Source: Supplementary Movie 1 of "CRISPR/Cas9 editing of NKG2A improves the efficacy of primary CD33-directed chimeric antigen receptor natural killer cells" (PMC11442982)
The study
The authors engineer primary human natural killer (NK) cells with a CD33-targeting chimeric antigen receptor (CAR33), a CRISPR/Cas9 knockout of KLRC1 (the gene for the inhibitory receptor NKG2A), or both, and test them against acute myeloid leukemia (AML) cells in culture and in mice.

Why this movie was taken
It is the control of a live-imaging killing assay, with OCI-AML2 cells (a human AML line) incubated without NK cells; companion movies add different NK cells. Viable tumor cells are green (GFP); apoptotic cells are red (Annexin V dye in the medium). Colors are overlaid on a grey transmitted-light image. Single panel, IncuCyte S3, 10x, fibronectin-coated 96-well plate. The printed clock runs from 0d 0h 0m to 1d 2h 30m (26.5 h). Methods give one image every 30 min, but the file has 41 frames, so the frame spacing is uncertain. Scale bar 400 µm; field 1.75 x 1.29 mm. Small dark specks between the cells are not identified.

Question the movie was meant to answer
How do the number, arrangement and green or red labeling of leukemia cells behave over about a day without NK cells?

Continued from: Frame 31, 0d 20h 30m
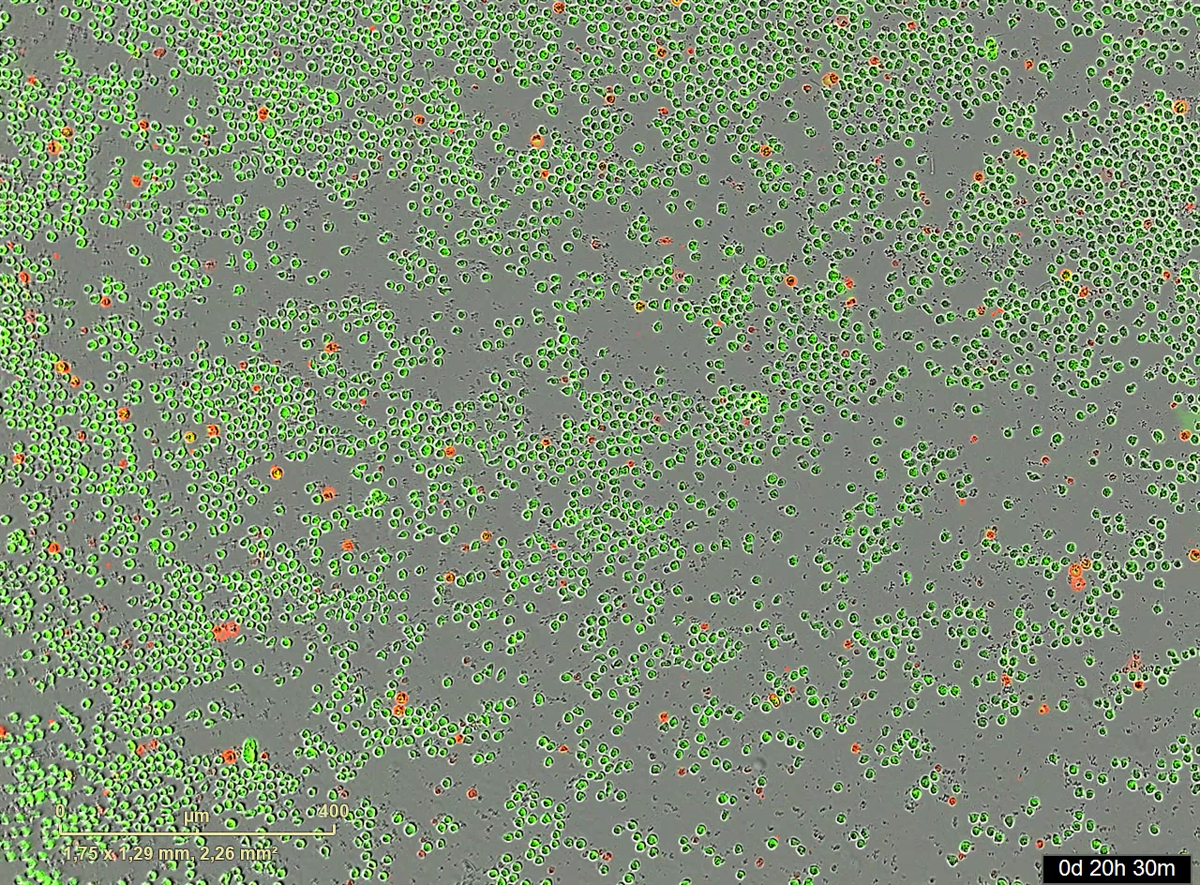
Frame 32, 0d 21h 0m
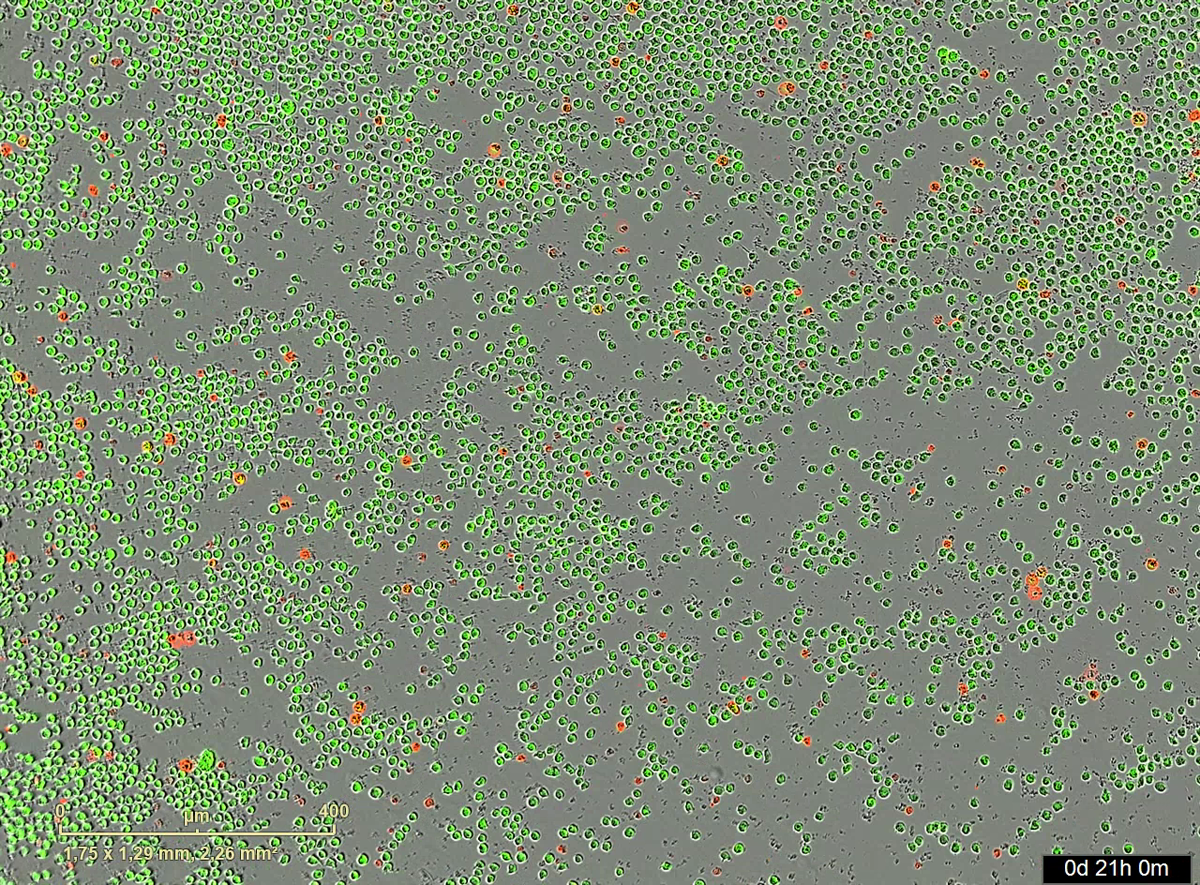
The living blasts keep rearranging while the dead cells stay almost fixed, so crawling explains this half hour better than fluid motion. The upper crowded region's pale dead cell and joined pair hold their spacing with other Annexin V-positive cells. Around the pale cell, loose living cells draw into a denser group on one side and form a short file leading away from it. The passive movement inferred earlier therefore seems intermittent or local, depending on how loosely each corpse is held.

The mottled knot and the knot that formed by 20h both persist, consistent with adhesion sustained locally while traction on fibronectin continues elsewhere. A spindle-shaped living cell in a populated patch fits that ongoing spreading.

Two double-labelled cells near that patch keep their GFP, so their cytoplasm has not fully leaked out. At most one or two Annexin V-positive cells look new, and they could have drifted in. The gain in viable cells over this half hour is only about 1%, too small to separate from counting error, though it continues the steady rise seen so far.

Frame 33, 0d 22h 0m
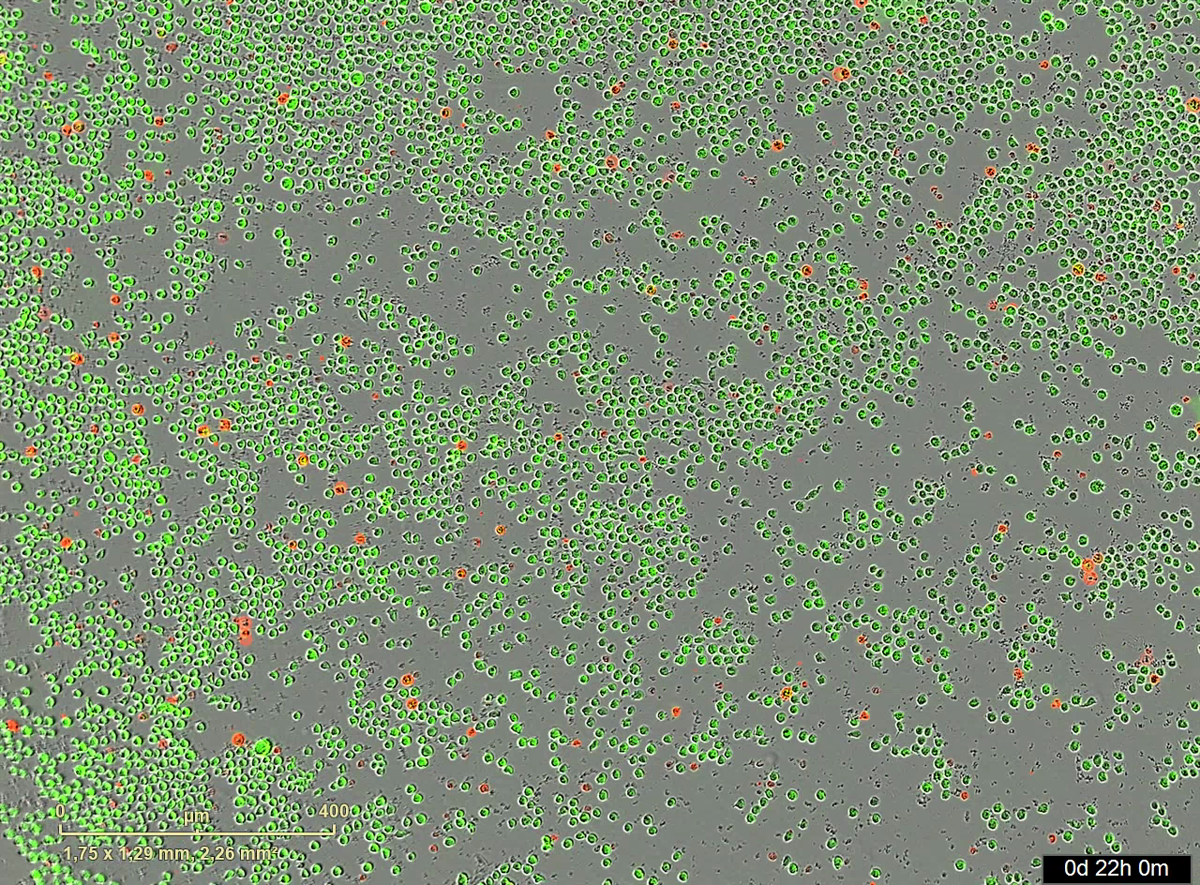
The living blasts keep rebuilding their groups by crawling. In the densely populated region, cells gather over the hour into a crowded strand beside a double-labelled cell, where there had been a loose gap. Away from it, one oval group disperses while another compacts. These opposite changes fit local motility with brief contacts better than flow or division. The mottled knot and the smaller bright knot persist, so adhesion still holds in a few places.

Some corpses move too. A large joined Annexin V-positive body swings from lying crosswise to nearly perpendicular without travelling far, as if it were tethered at one point and pushed by neighbours or fluid. Two touching dead cells part by about one cell diameter, with a living cell apparently between them, which makes local pushing plausible.

One double-labelled cell, first seen in that state at 15h, shifts toward Annexin V, probably as its membrane fails and GFP leaks out. Death remains sporadic. The field shift brings in a dense margin, but viable cells also rise about 5% in the area visible throughout, so growth continues.

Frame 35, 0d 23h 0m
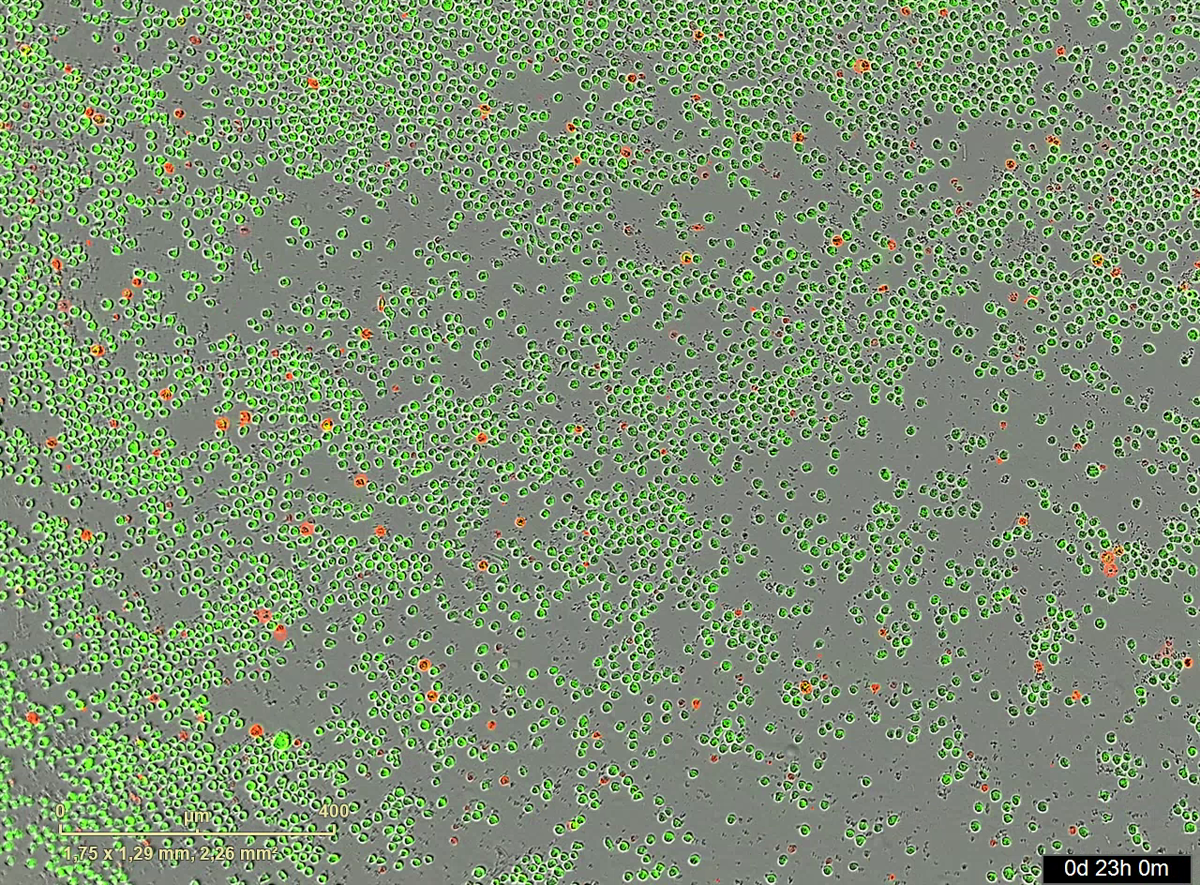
Dying blasts are losing membrane integrity one at a time, while weakly held corpses shift among the still-motile living cells. In the populated region, a broad, pale Annexin V-positive body occupies the site of a small labelled remnant by 22h30 and persists at 23h. A blast that swelled and ruptured would let the dye reach its inner membrane leaflet; a dead cell settling over the remnant could look the same. The large joined body keeps opening: one half stays near its former place while the other swings out by more than a cell diameter, weakening the single-tether picture and favouring two loosely attached dead cells.

Along the thinly populated upper gap, one Annexin V-positive cell and one double-labelled cell move about two diameters in roughly the same direction, while a nearby labelled cell stays put. Local fluid motion on unequally attached cells fits best. Another double-labelled cell retains GFP, and the mottled knot persists but looks more compact. Death remains scattered, while viable cells rise about 5% in this hour to some 2.5 times the starting number in the area visible throughout.

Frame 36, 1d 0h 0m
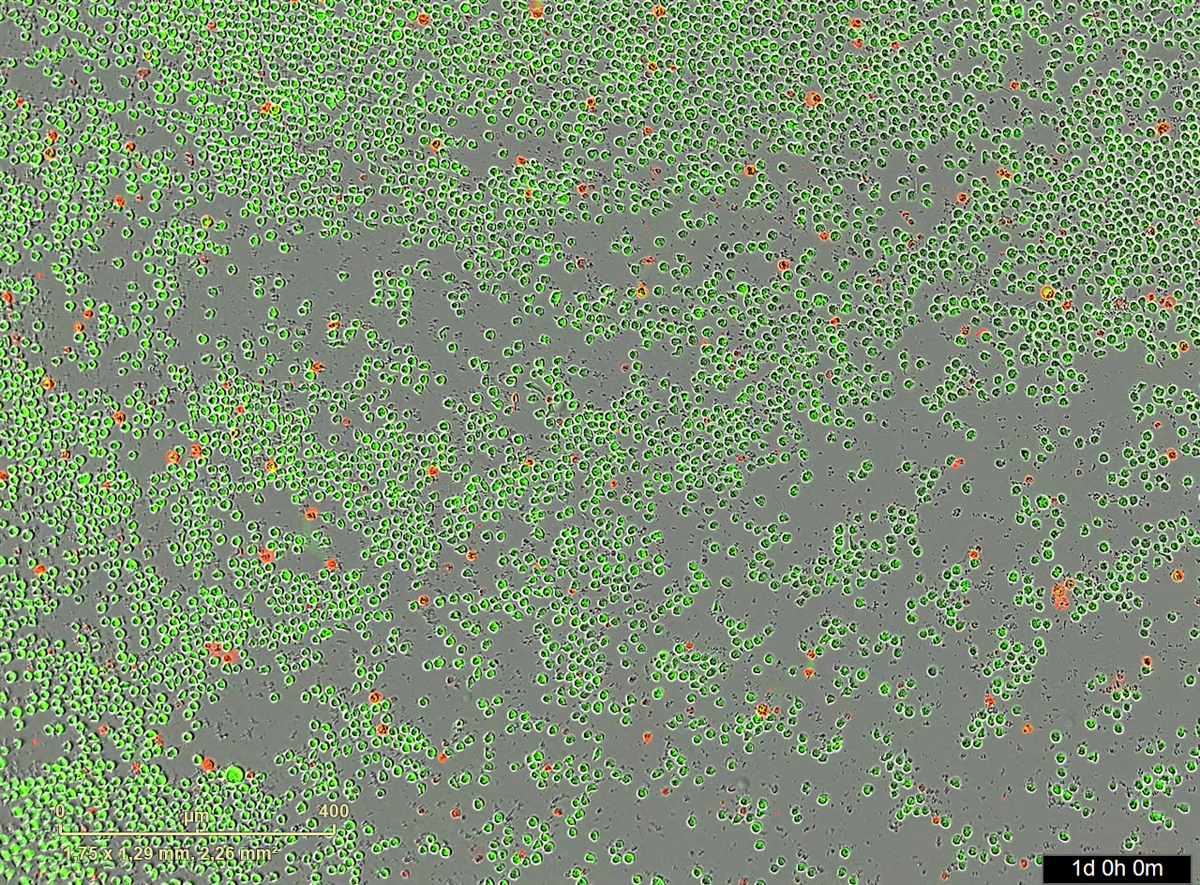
The blasts are still mostly viable after a day without NK cells, and death continues cell by cell. Two cells in populated patches appear newly double-labelled by 1d 0h, as expected when phosphatidylserine is exposed before GFP leaks out, although small displacements make their histories uncertain. Another double-labelled cell moves by nearly a diameter and retains both signals, thirteen hours after it first carried them.

The joined Annexin V-positive body tilts back: one half keeps its place while the other swings closer to level, consistent with loosely attached corpses nudged by living neighbours or fluid. An Annexin V-positive pair in the upper crowded region also rotates.

The mottled knot now has a smooth, round outline only about one and a half times a normal cell's width, so my piled-cells explanation looks weaker; a single large, perhaps polyploid, blast fits better. Its GFP and position beside the same corpse persist. Living cells still exchange places nearby. The field shift brings in more of the dense margin, but viable cells have risen to about 2.6 times the starting number even in the area visible throughout.

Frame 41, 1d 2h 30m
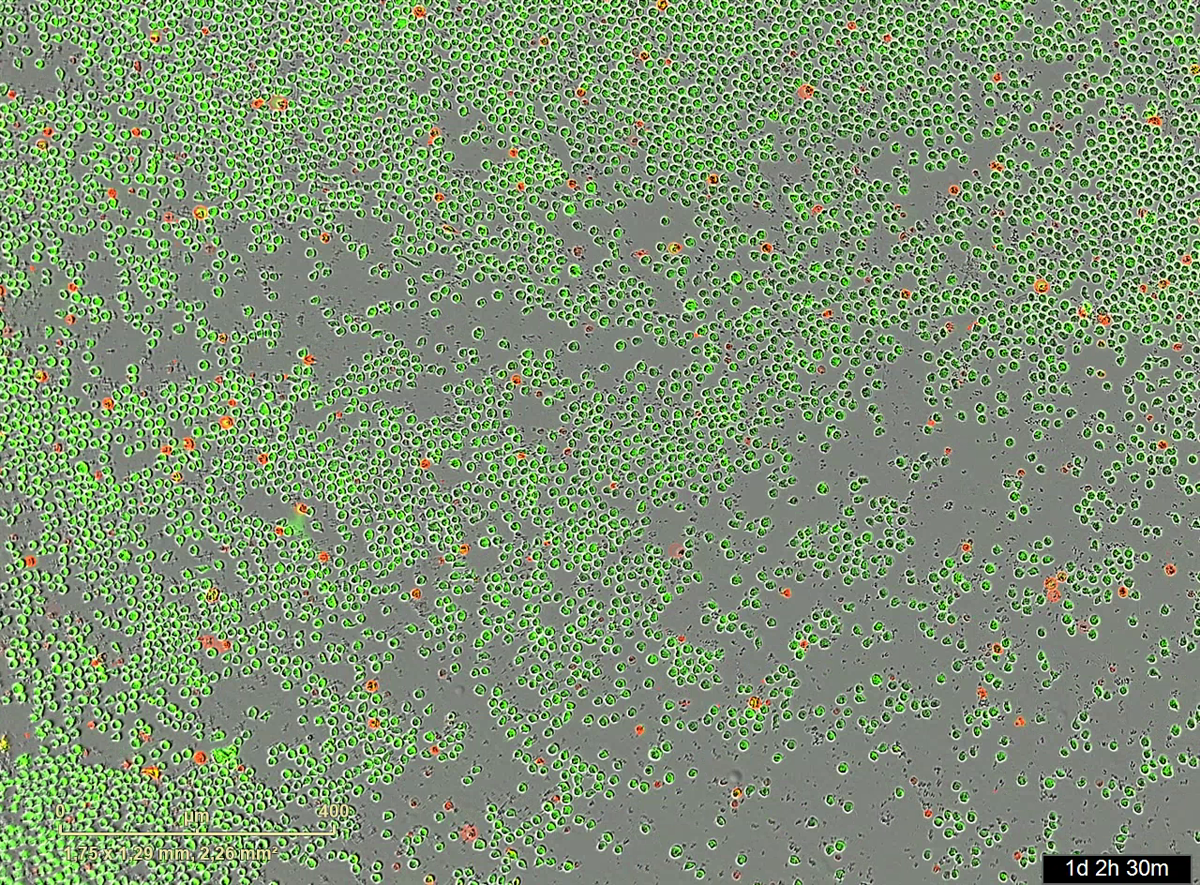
The blasts end the day still mostly GFP-positive and motile, with single cells dying at different paces. In one populated patch, the cell double-labelled since 11h keeps GFP until 1h30 and then loses most of it by 2h, as expected when the membrane fails; it had spent more than fourteen hours with phosphatidylserine apparently exposed. A nearby blast gains Annexin V and becomes strongly labelled by 2h30, and a few others appear newly double-labelled. No front of death forms.

A large Annexin V-positive body shrinks and travels about two and a half cell diameters toward another corpse, while a third corpse keeps its place. A diffuse GFP haze lies along its path; a thinly spread or raised living cell could be towing it, though this is a guess.

Living cells in the open region gather into a rounded group by 2h, then loosen. The large round GFP-positive body becomes irregular again, so the smooth outline at 1d 0h was temporary and does not settle single blast versus pile. Background death stays low: about 4% of labelled cells carry Annexin V, against about 8% at the start. In the area visible throughout, viable cells have risen about 11% since 1d 0h and nearly threefold over the movie.

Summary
Left without NK cells, OCI-AML2 blasts stay mostly viable, multiply and gather into changing patches. At 0h they are round, GFP-positive and scattered singly or in short chains. They crawl by about half a cell diameter or more each half-hour and exchange neighbours, each in its own direction, while most corpses hold their places; actin and integrin traction on fibronectin is the probable means. By 11h they form loose groups separated by gaps. From 16h to 20h30 these groups widen and merge, and by 1d 2h30m much of the field is a crowded, mostly single-layered sheet, though one region stays sparse. Most contacts loosen within an hour or two; a few bright knots last longer.

Viable cells rise steadily throughout, nearly threefold in the area visible in every image, doubling about every 17 h. In sparse spots a few large round cells are replaced by two smaller touching cells, as in division.

Single cells die throughout. Some carry Annexin V while retaining GFP, then lose GFP as the membrane probably fails. Corpses persist and sometimes shift, and no front of death spreads.

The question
The movie answers it well for one well. In the area visible throughout, viable cells go from about 1,140 at 0h to 1,740 at 11h, 2,200 at 16h, 2,590 at 20h30 and 3,330 at 1d 2h30m. Arrangement changes from scattered cells to loose groups, then broad crowded patches with remaining gaps. Annexin V-positive cells rise from about 100 to 136 in the first 3h, then stay near 120 to 150, so their share falls from about 8-9% to 4%. This is low background death without NK cells; in the companion well with CAR33 KLRC1-knockout NK cells, by contrast, GFP-positive cells almost disappear.

Division is the best explanation of the gain: the rise is close to exponential, the centre of the field triples, and the living cells show no common inward drift. Inflow or late settling may add to it, and few individual divisions could be followed. One well shows no variation between wells.

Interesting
1. The gain is uneven: comparing ninths of the field, cells rise about twofold in the sparsest lower region and up to about three and a half times in the upper part. Every part gains, so growth is general, but migration, fluid-driven redistribution or local differences in growth probably shape it. I am sure of the unevenness, not its cause. Whole-well imaging with nuclear tracking and a division-dilution dye would separate them.

2. A large GFP-positive body stays beside an Annexin V-positive corpse from about 16h to the end, changing outline. It could be a pile, a polyploid blast or a cell interacting with the corpse. The persistence is secure, the identity is not. Confocal imaging with nuclear and membrane dyes would tell, and a pH-sensitive corpse label would test engulfment.

3. Double-labelled cells lose GFP at very different paces. One does so within about an hour or two of gaining Annexin V; another keeps both labels from 11h to 1d 1h30m, over fourteen hours, and then loses most GFP within half an hour. Death routes or membrane repair may differ. I am fairly sure of the timing, since both were followed image by image, though overlap with a living cell can mimic double labelling. Tracking with a caspase-3 reporter, an impermeant DNA dye and a caspase inhibitor would test this.

